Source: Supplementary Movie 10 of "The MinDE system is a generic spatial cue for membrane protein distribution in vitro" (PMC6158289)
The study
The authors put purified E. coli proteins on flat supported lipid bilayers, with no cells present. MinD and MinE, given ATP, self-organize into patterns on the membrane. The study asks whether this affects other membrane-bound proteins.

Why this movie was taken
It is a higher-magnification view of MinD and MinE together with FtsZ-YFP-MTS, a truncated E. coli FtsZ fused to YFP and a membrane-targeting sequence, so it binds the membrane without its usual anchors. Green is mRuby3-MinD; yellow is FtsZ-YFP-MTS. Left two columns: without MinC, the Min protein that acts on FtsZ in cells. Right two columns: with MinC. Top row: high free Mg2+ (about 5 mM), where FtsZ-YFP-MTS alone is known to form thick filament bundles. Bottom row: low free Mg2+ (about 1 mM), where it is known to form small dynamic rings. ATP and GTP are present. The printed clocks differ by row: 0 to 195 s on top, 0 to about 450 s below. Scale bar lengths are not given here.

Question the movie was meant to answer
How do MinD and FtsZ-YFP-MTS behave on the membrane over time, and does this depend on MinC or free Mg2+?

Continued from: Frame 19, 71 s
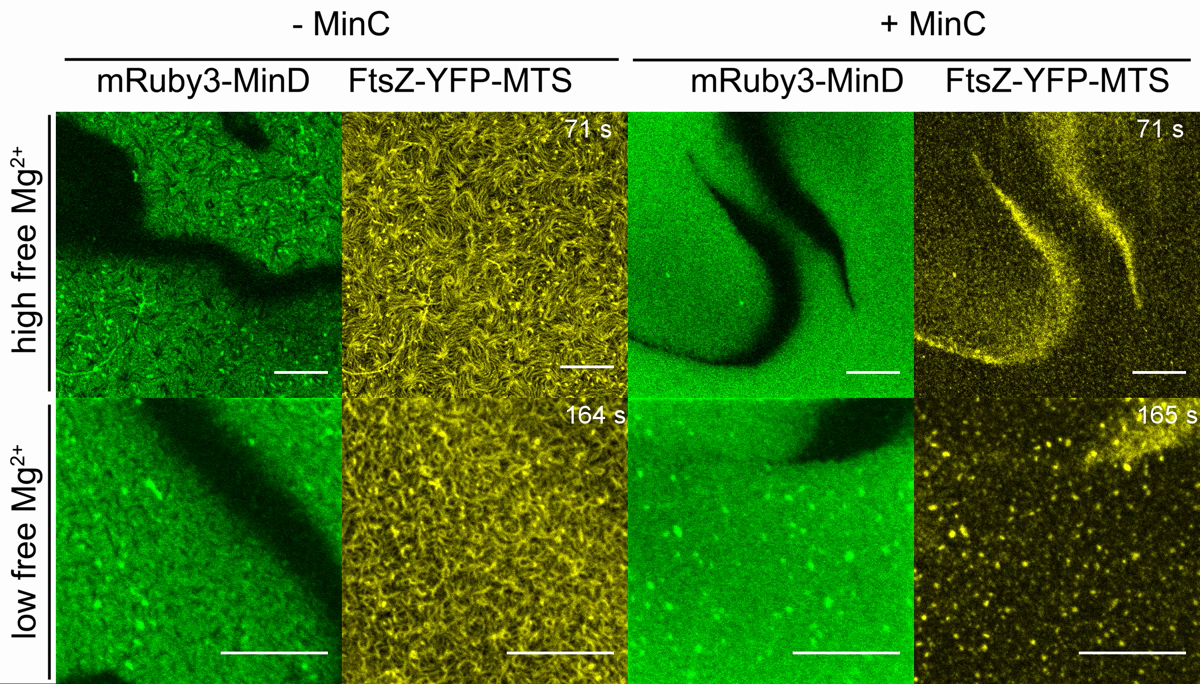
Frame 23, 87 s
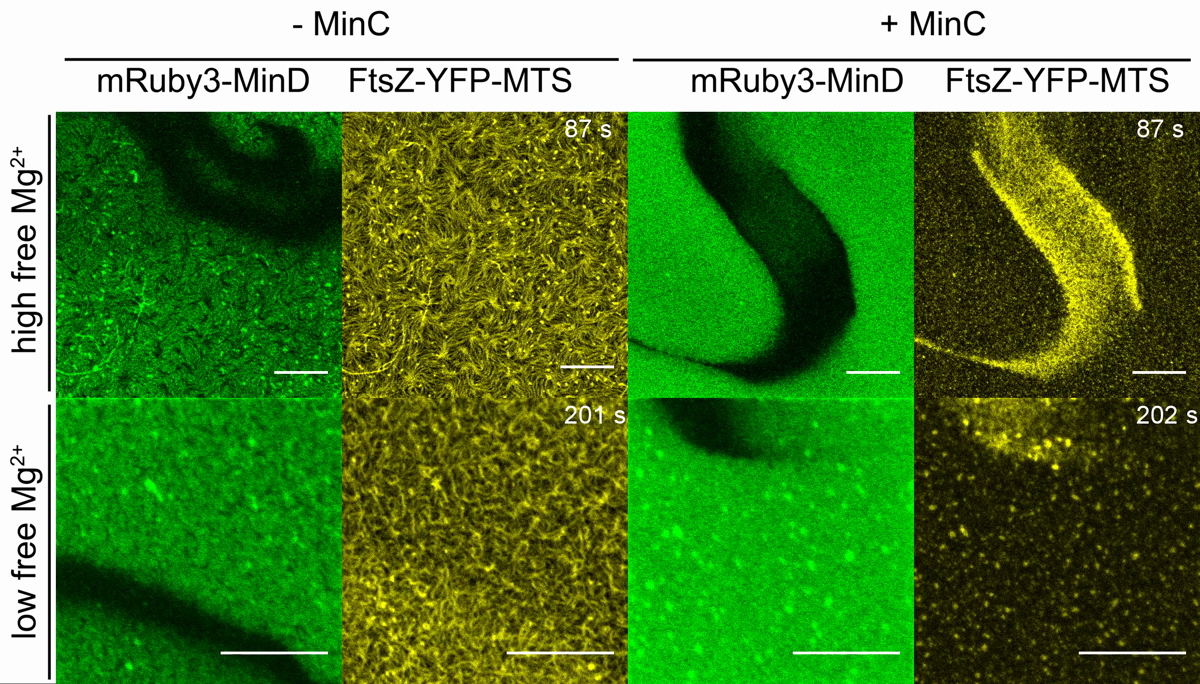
With MinC, FtsZ keeps chasing MinD-free membrane. At high Mg2+, MinD drains from the bridge between two troughs, merging them by 79 s. FtsZ thickens inward from its two flanking bands and spans most of the new gap by 83 to 87 s, so assembly trails MinD loss by several seconds. It stays dense even as faint MinD reappears there, probably with too little MinC yet to clear it. At low Mg2+, MinD clears one side of the gap while refilling the other, so the gap travels along its sharp border. Diffuse FtsZ follows, offset toward the refilling side, as lagging assembly and loss predict.

Without MinC, the high-Mg2+ trough curls around an island of MinD, resembling the spirals Min proteins form in other bilayer work, while FtsZ bundles keep their layout. At low Mg2+, one trough leaves and another advances. The FtsZ mesh looks denser around this second trough, again modestly favouring weak MinC-independent modulation.

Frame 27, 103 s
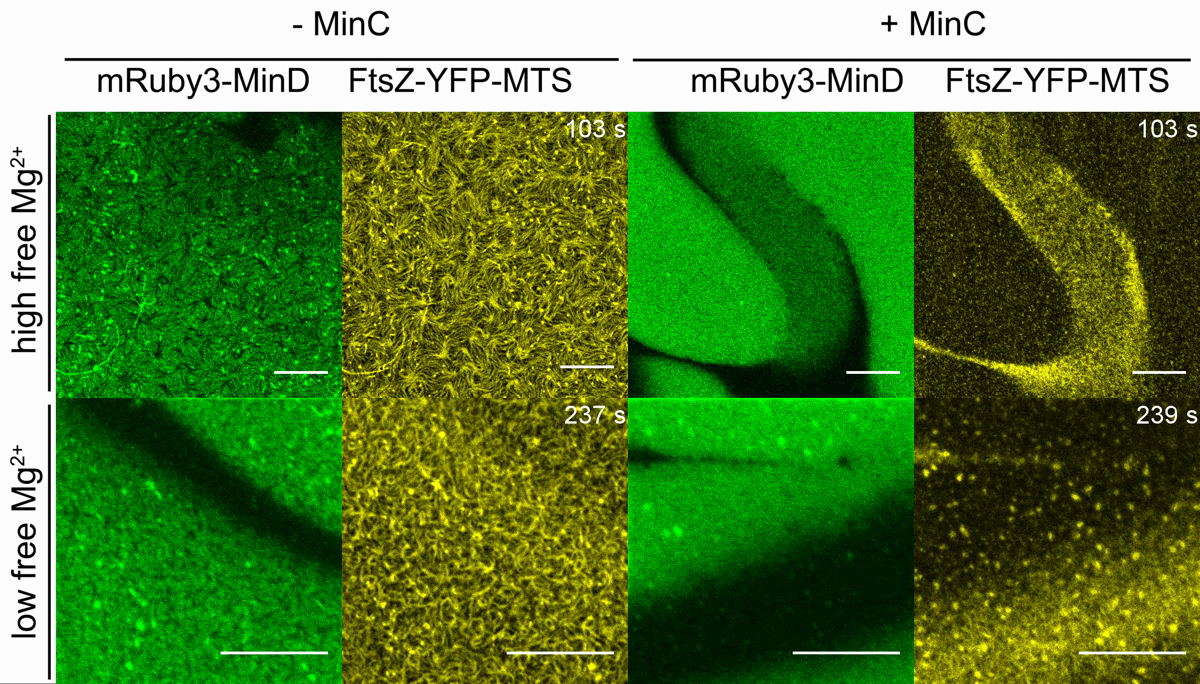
With MinC, FtsZ redistributes as one MinD cycle closes and another opens. At low Mg2+, MinD refills the old gap to a thin seam by 229 s, and its diffuse FtsZ fades to a faint line plus spots. From 220 s MinD drains inward from the opposite corner, and FtsZ assembles behind that front, densest where MinD left first; the newly vacated margin is still sparse, the expected assembly lag. At high Mg2+, MinD thickens inside the trough and FtsZ dims there, remaining brightest along the borders and spreading where MinD opens new membrane below.

Without MinC, MinD clears the spiral's island by 91 s and then refills most of the high-Mg2+ trough, while FtsZ bundles keep their layout. At low Mg2+, as the trough crosses the field, the denser FtsZ mesh spreads behind it and the thinner mesh ahead shrinks. This repeated pattern strengthens the case for weak MinC-independent modulation, probably through membrane competition, but the mesh never clears.

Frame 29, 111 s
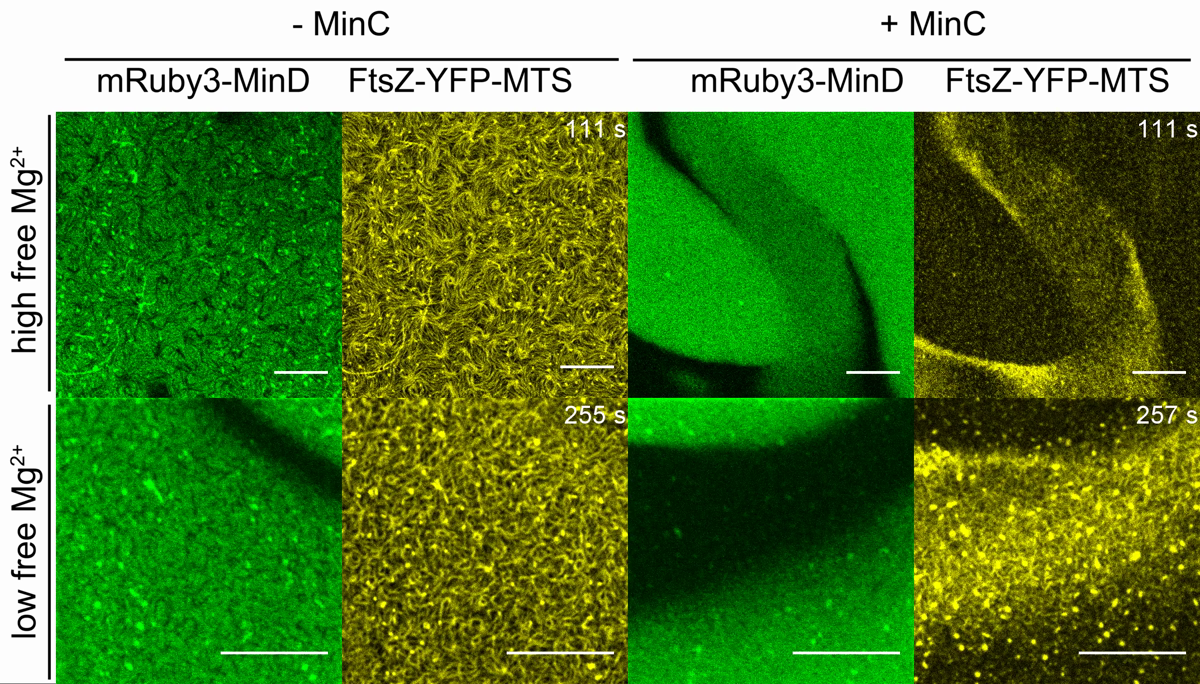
With MinC, FtsZ reclaims low-Mg2+ membrane as soon as MinD leaves it. By 248 s MinD has drained to a strip beside the old seam, and by 257 s that strip is gone, merging seam and new gap up to the sharp border. FtsZ fills this space within about 18 s. It is brightest along the former seam and sparser just beside it, where MinD left last, so filaments surviving in the seam probably gave regrowth a head start. In the corner MinD left first, MinD has returned and diffuse FtsZ is thinning, leaving spots. At high Mg2+, MinD thickens across the trough and cuts it off from the lower gap; FtsZ fades there to border bands but spreads where the lower MinD island dissolves.

Without MinC, MinD refills the high-Mg2+ field and a small new hole opens at its edge, while FtsZ bundles keep their layout. As the low-Mg2+ trough moves toward the far corner, the FtsZ mesh stays denser in and around it and thinner where MinD has been back longest, so FtsZ still follows the wave without being cleared.

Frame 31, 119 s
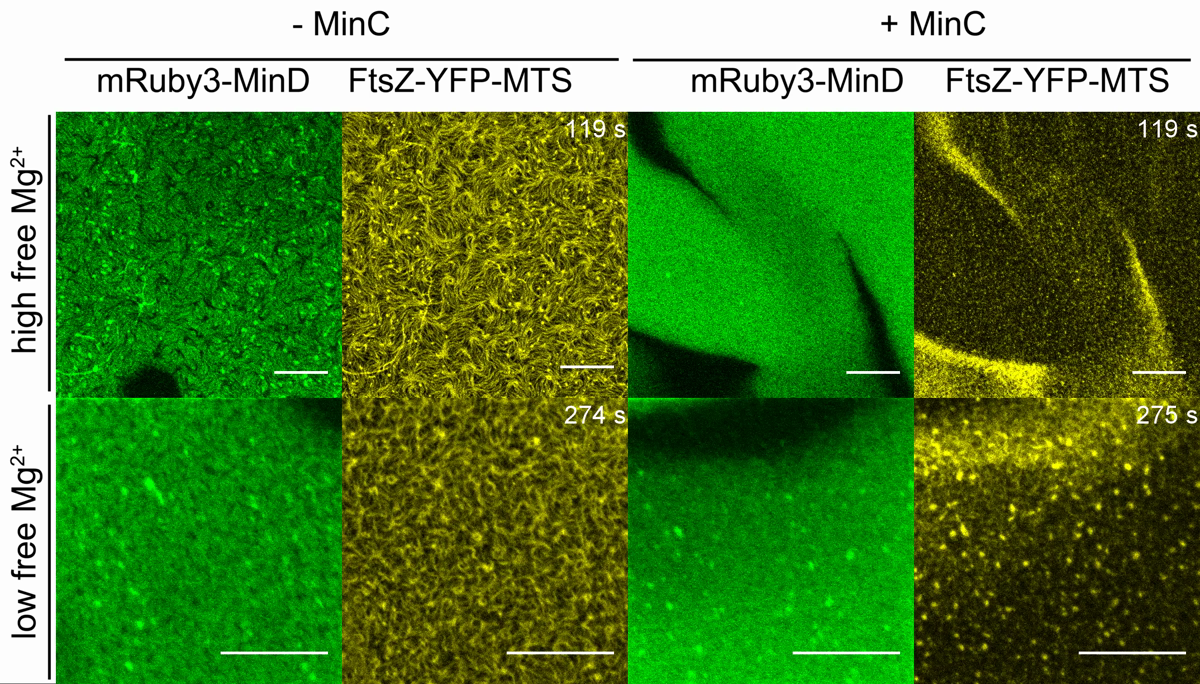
With MinC, returning MinD strips away the FtsZ mesh that had just rebuilt. At low Mg2+, MinD refills most of the gap by 266 s, when FtsZ still overlaps it as a thinning mesh. By 275 s the mesh there is nearly gone except for spots, so clearance trails MinD by roughly 10 s, probably the time needed to recruit enough MinC. Meanwhile MinD's sharp border retreats as that patch detaches, and FtsZ shifts after it as a narrower band offset toward the refilling side. At high Mg2+, MinD fills the middle of the upper trough, leaving two slivers where FtsZ persists as bands. The MinD island in the lower gap dissolves, and FtsZ stays dense there.

Without MinC, the new high-Mg2+ MinD hole expands under bundles that keep their layout. At low Mg2+, the trough leaves and MinD refills behind it, but the FtsZ mesh stays continuous; its field-wide softening is probably focus. MinD passage still clears nothing by itself.

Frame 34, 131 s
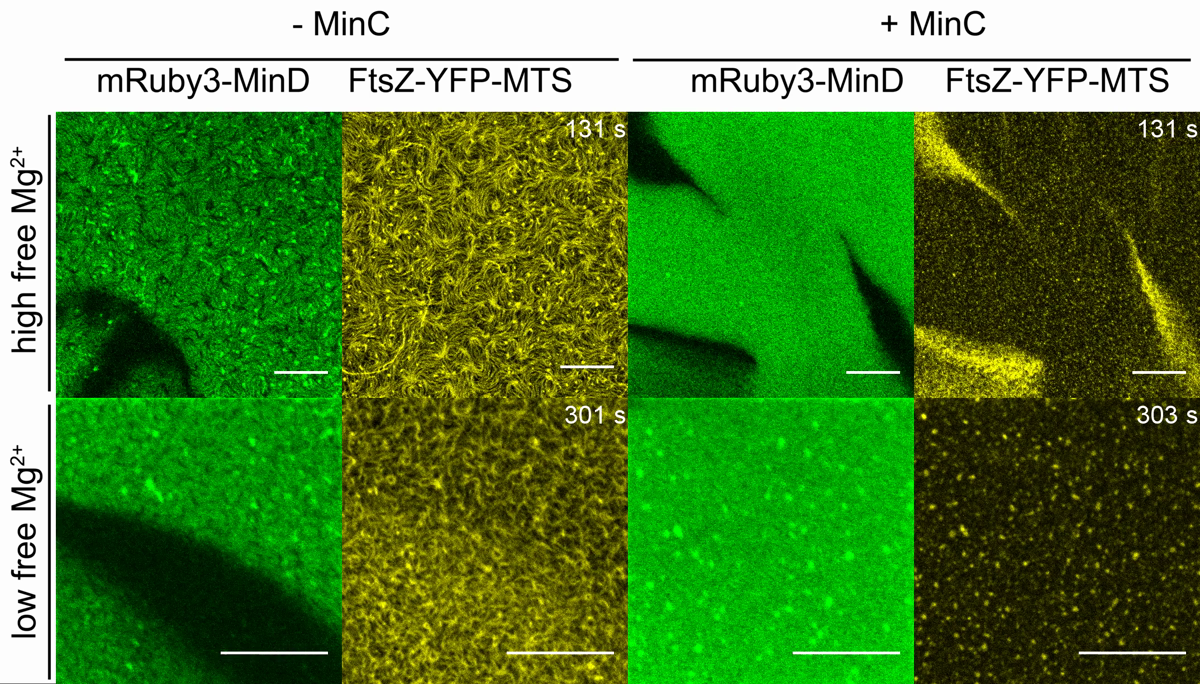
With MinC, MinD now covers the entire low-Mg2+ field, and FtsZ has lost its last refuge there. MinD closes the remaining gap between 285 and 294 s; the FtsZ band thins as it does so, and by 303 s only spots remain, so these resist a full field of MinD and presumably MinC. At high Mg2+, MinD completes the bridge between the two upper troughs, each of which then widens, with FtsZ spreading into them. In the lower gap, MinD refills behind the sharp border, yet FtsZ still lies over the intermediate MinD, the same clearance lag.

Without MinC, the high-Mg2+ hole grows into an expanding arc as MinD rebinds at its centre, while bundles keep their layout. At low Mg2+, a MinD trough sweeps in from a corner, and FtsZ is visibly denser within and behind it than ahead, where the mesh is more open. This is among the clearest support yet for MinC-independent modulation, probably through membrane competition, but it redistributes FtsZ without clearing it.

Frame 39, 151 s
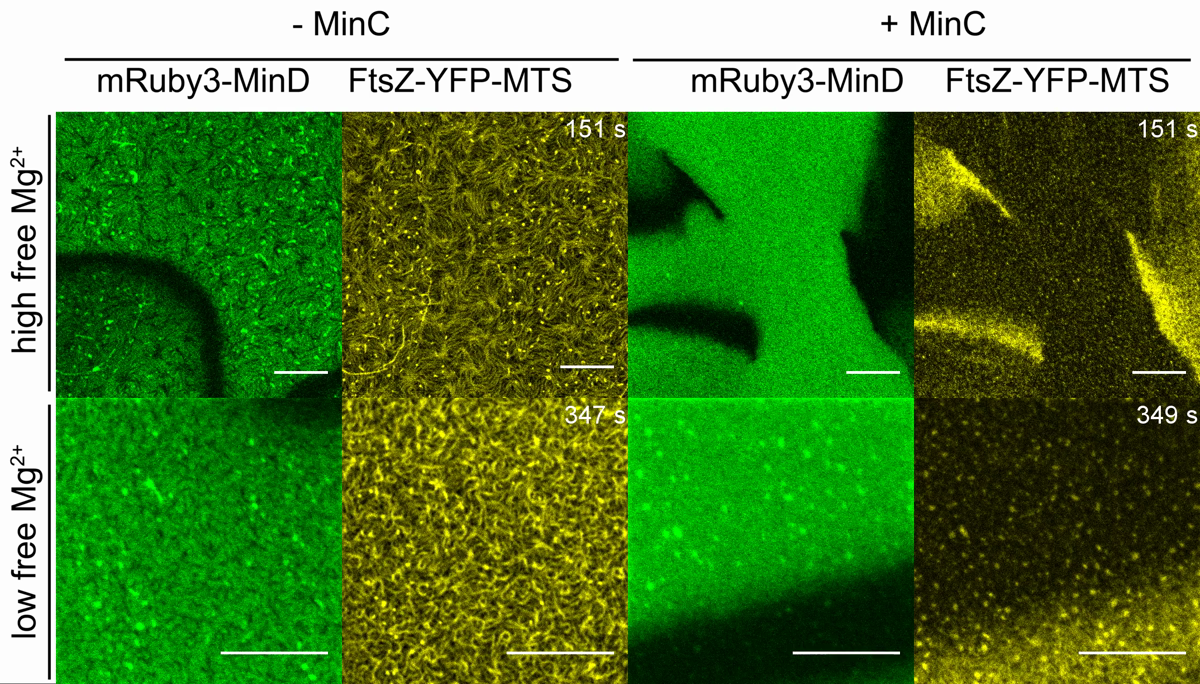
With MinC, FtsZ starts over from a nearly stripped low-Mg2+ membrane. MinD holds the whole field until about 321 s, and the diffuse FtsZ mesh stays absent until MinD lets go. MinD opens a corner at 331 s, and by 349 s it has left a broad zone there. FtsZ rebuilds behind that front, densest where MinD left first and sparse just inside the edge. Depletion was therefore reversible, with MinC probably leaving alongside MinD. At high Mg2+, MinD clears a new strip that joins the lateral trough, where FtsZ is only faintly appearing by 151 s. As MinD refills the lower gap, FtsZ contracts to a band along its sharp border.

Without MinC, the high-Mg2+ MinD arc expands with MinD refilling behind it. The bundles keep their layout, but FtsZ inside the arc is again up to 5% denser, including where MinD has already begun to return, so this weak response lags the wave. At low Mg2+, the denser FtsZ mesh spreads as the trough crosses and is nearly even once it leaves, again supporting weak modulation without clearance.

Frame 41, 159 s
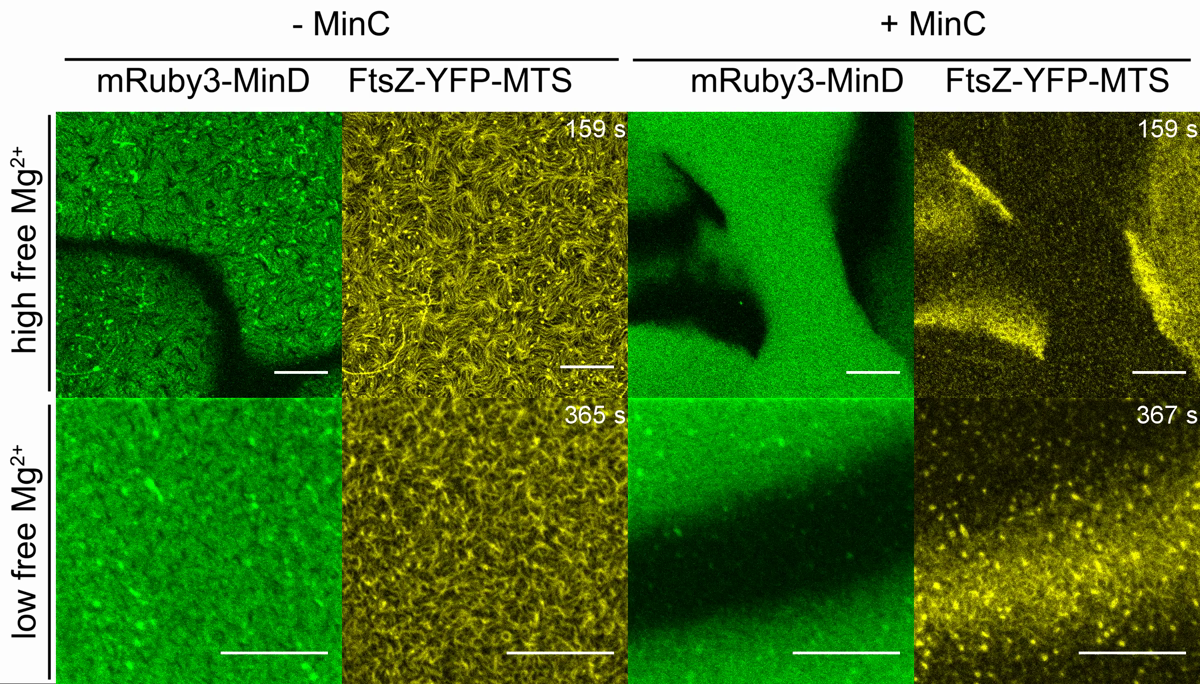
With MinC, FtsZ now travels as a band trailing a MinD trough. At low Mg2+, MinD keeps retreating inward and, by 358 s, begins rebinding in the corner it left first; by 367 s the gap is a trough crossing the field. FtsZ assembles behind the clearing edge but is densest toward the refilling side, where it overlaps returning MinD, and it thins in the corner where MinD has been back longest. The vacated front half holds mainly spots, so both assembly and clearance lag, probably while MinC unbinds or accumulates. At high Mg2+, FtsZ fills the lateral strip where it was only faint at 151 s. As MinD thins between the upper and lower gaps, FtsZ broadens in the lower one, while refilling MinD confines the uppermost FtsZ to a thin border band.

Without MinC, the high-Mg2+ MinD arc fuses with a corner trough over bundles that keep their layout. At low Mg2+, MinD is even and the FtsZ mesh stays continuous; its slight fading fits weak modulation or focus drift.

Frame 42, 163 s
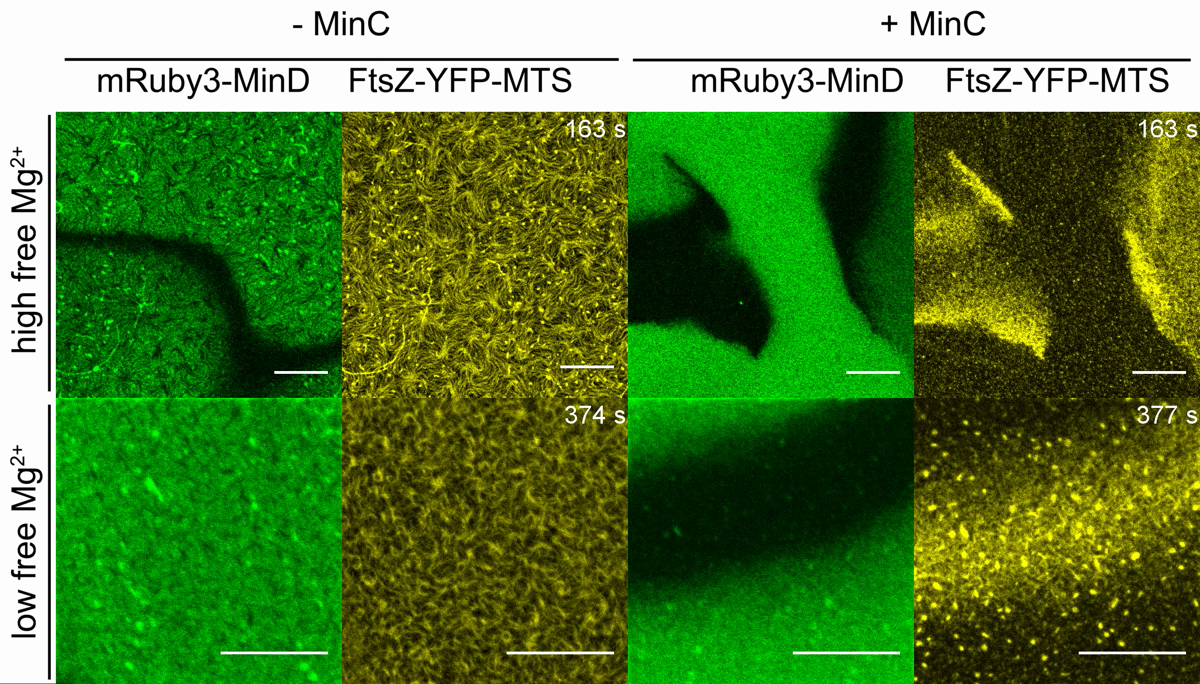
With MinC, MinD collapses quickly from membrane it held only partially, while FtsZ has yet to respond fully. At high Mg2+, the thinning MinD between the upper and lower gaps is lost within 4 s, merging them into one large gap. FtsZ there still largely keeps its previous layout, dense along the lower border and fainter above, and the newly freed side near the dense MinD remains sparse. This again fits several seconds of lag for filament assembly. At low Mg2+, the trough advances as MinD leaves its front and thickens behind. The FtsZ band moves the same way over about 10 s: diffuse mesh appears in the formerly sparse front half and thins to spots at the rear. The band probably moves by assembly in front and MinC-driven loss behind, not by filaments being carried along.

Without MinC, the high-Mg2+ trough narrows as MinD refills behind it, over bundles that keep their layout. At low Mg2+, MinD stays even and the FtsZ mesh continuous; its further field-wide softening is probably focus.

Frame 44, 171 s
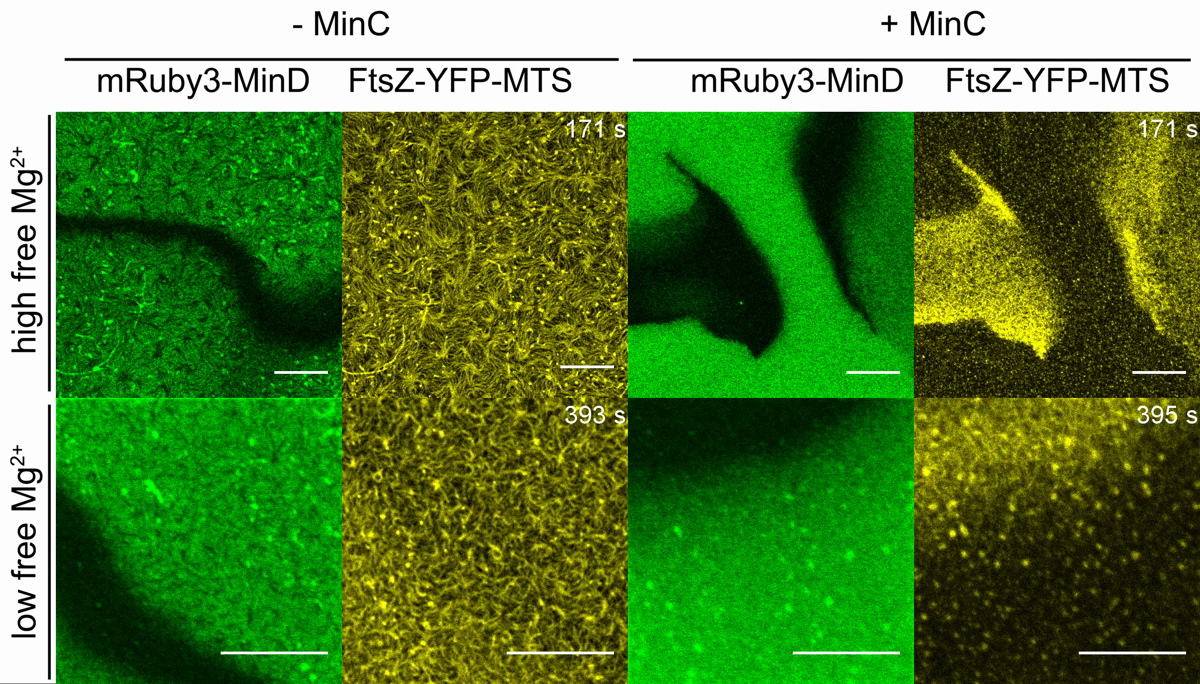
With MinC, FtsZ catches up with the MinD loss that had outpaced it. At high Mg2+, it fills the merged gap within about 8 s of the merger, spreading from the dense lower border into the previously sparse side beside the MinD patch. That supports lagging assembly rather than membrane unable to bind FtsZ. MinD is already returning faintly deep inside this gap, where FtsZ stays dense, probably because little MinC is bound yet. In the lateral trough, MinD retreats at the inner edge and thickens behind; the FtsZ band spreads faintly inward and narrows at its lower end. At low Mg2+, the MinD trough shrinks toward one corner and the FtsZ band follows, leaving mostly spots where MinD has refilled.

Without MinC, the high-Mg2+ trough thins along one arm and shifts at the other, over bundles that keep their layout. At low Mg2+, a new trough enters and the FtsZ mesh, though continuous, is already over 20% denser inside it than ahead, so the MinC-independent response appears within about one frame of MinD loss. The mesh also sharpens across the whole field, supporting focus as the cause of its earlier softening.

